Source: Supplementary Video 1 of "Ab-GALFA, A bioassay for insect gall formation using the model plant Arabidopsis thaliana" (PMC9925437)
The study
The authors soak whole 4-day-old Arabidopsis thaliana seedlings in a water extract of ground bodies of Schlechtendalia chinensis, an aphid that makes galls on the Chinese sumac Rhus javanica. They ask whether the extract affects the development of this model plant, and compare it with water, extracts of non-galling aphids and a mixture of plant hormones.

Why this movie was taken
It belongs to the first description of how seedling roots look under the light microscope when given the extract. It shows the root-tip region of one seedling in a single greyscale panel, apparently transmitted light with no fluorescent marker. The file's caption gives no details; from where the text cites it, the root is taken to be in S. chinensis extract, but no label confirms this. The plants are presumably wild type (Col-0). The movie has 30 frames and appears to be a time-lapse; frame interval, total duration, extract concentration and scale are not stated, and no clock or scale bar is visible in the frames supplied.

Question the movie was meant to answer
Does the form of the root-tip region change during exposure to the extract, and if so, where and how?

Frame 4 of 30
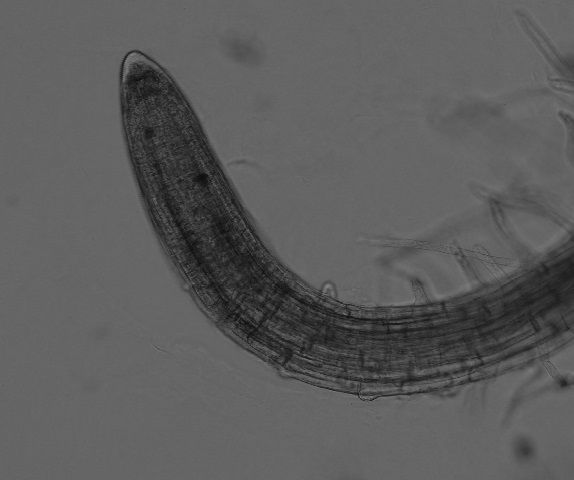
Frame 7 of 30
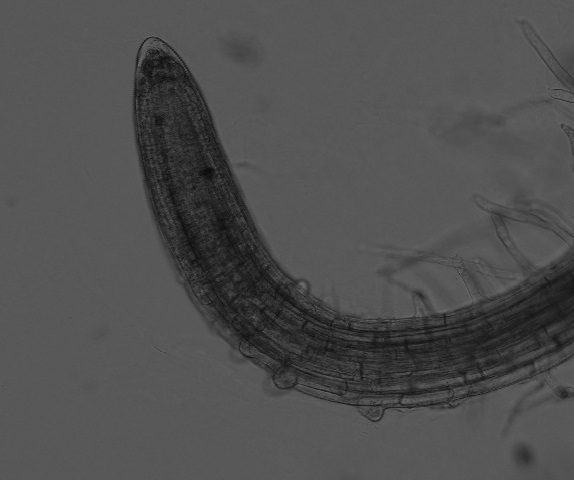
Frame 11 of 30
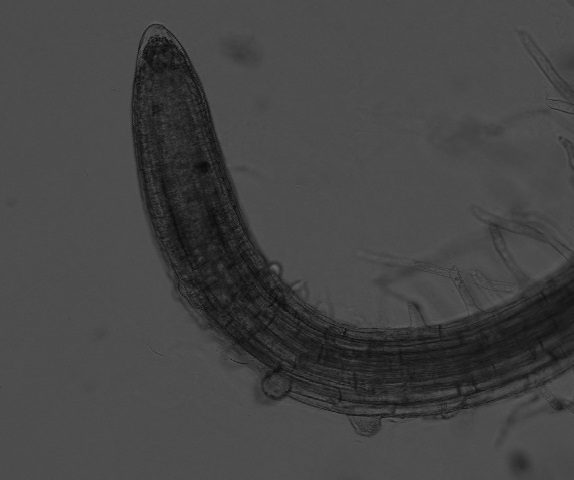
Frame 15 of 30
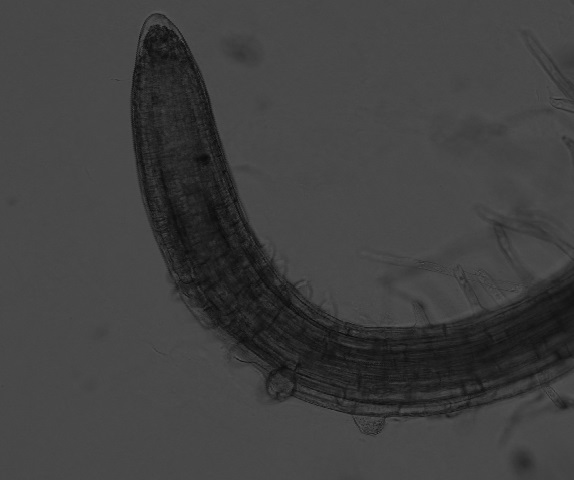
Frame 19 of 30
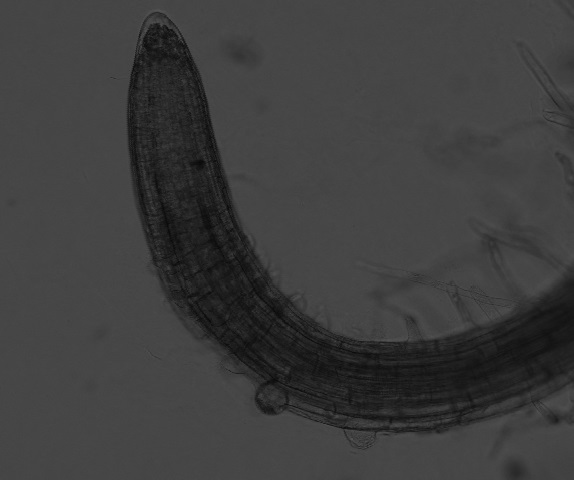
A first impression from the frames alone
A tipward relay of hair-like domes in which nearly every dome stops as a stub. Seen: smooth domes appear one after another on the inner flank (about frames 4, 7, 9, 11-12, 16, 23-24 and 30), each closer to the apex. Each is crisp for a few frames, then loses its outline, and a short stub persists. None becomes a tube. Established: hair cells normally pass from bulge to sustained tip growth. Inference: initiation continues, but the switch to tip growth fails in each new cell as it reaches competence. The lesion would then depend on developmental stage and would not be general toxicity. Focus change can hide any one cell, but repetition in neighbours is harder to dismiss.

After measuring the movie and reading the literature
Budding root hairs swell, then abruptly stop
In one seedling root thought to be in gall-aphid extract, hair buds swell one after another nearer the root tip, none of the ten followed is seen to become a hair, and at least two of them appear to collapse suddenly.

What cannot be tested comes first: there is no water movie, viability marker, z-stack or frame interval, and only one root. Whether the extract causes what follows is open.

A root hair starts as a bulge on an epidermal cell and normally grows on as a tube (established). I followed ten bulges, seven on the inner flank and three on the outer. None is seen to become a tube, although length can be judged well for only three. The first reader's observation is therefore confirmed. Outer bulges, however, exist from frames 3-5, not only from frame 27.

The inner bulges appear in order towards the apex. The newest lies 308 px from the apex at frame 3 and 244 px at frame 16; after that the distance stays near 240 px while tissue behind extends. This looks like a maturation front that moves tipward and then settles (inference).

How do they end? In six of ten, change stops within one or two frames and the bulge is then nearly frozen. In two, a round bulge clearly loses its shape between consecutive frames: inner bulge B at frame 10 and an outer bulge at frame 9, where only a wrinkled line remains. Three more look similar but are blurred. A profile bulge turns granular at frame 9 and keeps its size to frame 21. Nearby bare edge is steady at the four steps tested, so focus does not explain them. On refocus, bulges A and B are short speckled stubs.

Evidence against a general collapse: one outer bulge stays round for twenty frames, the profile bulge keeps its dome, one inner bulge shows no abrupt step, and frame-to-frame correlation is just as low during growth as at the supposed collapse. I put collapse or death as the usual fate at about 55%, and living arrest at about 30%.

The claim that the defect is stage-specific and not toxic is unsupported. Two older short hairs do not lengthen either, though they may have finished growing.

The paper shows a row of domes in Fig. 2D and ballooning cells in Fig. 3B, but the passages read report no sequence or fate. Most of its treated roots carry long hairs, so stubs are not the general endpoint. Bulge arrest and bursting are known from wall and oxidase mutants. What remains new is a time order and sudden stop in one root: a known kind of failure in a new setting.

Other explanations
1. Living arrest at the bulge-to-tip-growth switch (first reader): about 0.3 for the group. For: 0 of 10 become tubes; the ball and D keep a dome shape. Against: B and outer2 collapse. Its stage-specific, non-toxic part is not supported: two older short hairs also stay at 40-41 and 22-24 px over f5-19, though they may simply have finished growing.
2. Domes continue as hairs out of focus: about 0.05 for A, B, D; open for the ball and the blurred or late domes.
3. Mounting, hypoxia, osmotic or light stress, not the extract, as cause: about 0.35 (a cause, compatible with collapse). For: treated roots in most of the paper's figures have long tubes. Against: tissue goes on extending and new domes start up to f28. Untested.
4. Pure focus or drift artefact: about 0.05. Debris stays within 2 px to f18; edge control in a check. Frames 27-30 do shift and refocus, so G's late graininess is not counted.

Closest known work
Nearest in system: PMC9925437 (source, opened): the same domes and swollen cells, without fate or timing.
Nearest in kind: PMC7357788 (opened at passages): lrx1 root hairs are swollen and frequently burst; lrx1 lrx2 is virtually hairless. Differs: wall-integrity mutant, no insect extract. 
PMC5052636 (opened at passages): maize rth6 arrests as bulges, and it says csld3/kjk arrest shortly after initiation; genetic.
PMC12329188 (opened at passages): rhd2/RBOHC hairs remain bulges without tip-focused calcium; genetic.
PMC2396171 (opened at passages): prc1-1 uncontrolled bulging of hair cells; no collapse sequence.
PMC7768022 (opened at passages): assay separating protoplast retraction from necrosis in heat-stressed root hairs; the method needed here.
PMC6018909 (opened at passages): only its reference list matched.
PMC5181580 (abstract only): hormones in hair initiation and elongation.
Left as new: only the time order and the sudden stop, with collapse in some domes, in one root presumed to be in this extract.

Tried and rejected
Step correlation as a test of collapse: rejected, because it is equally low during growth; kept only as a marker of when change stops. Phase-correlation tracking lost the inner domes after f16, replaced by template matching. Outer-dome tracking drifts after f21 and is not used beyond it. Automatic dome height failed before f9, so D's growth is by eye. Ball radius comes from a rim fit that scatters by about 2 px after f21. Whole-field focus change rejected for B, C, E, D, not for A or for G after f27. The earlier wording that every followed bud collapses was too wide and is withdrawn. Ten searches of open-access titles and abstracts found no report of hair collapse under a gall-insect extract; weak evidence of absence.

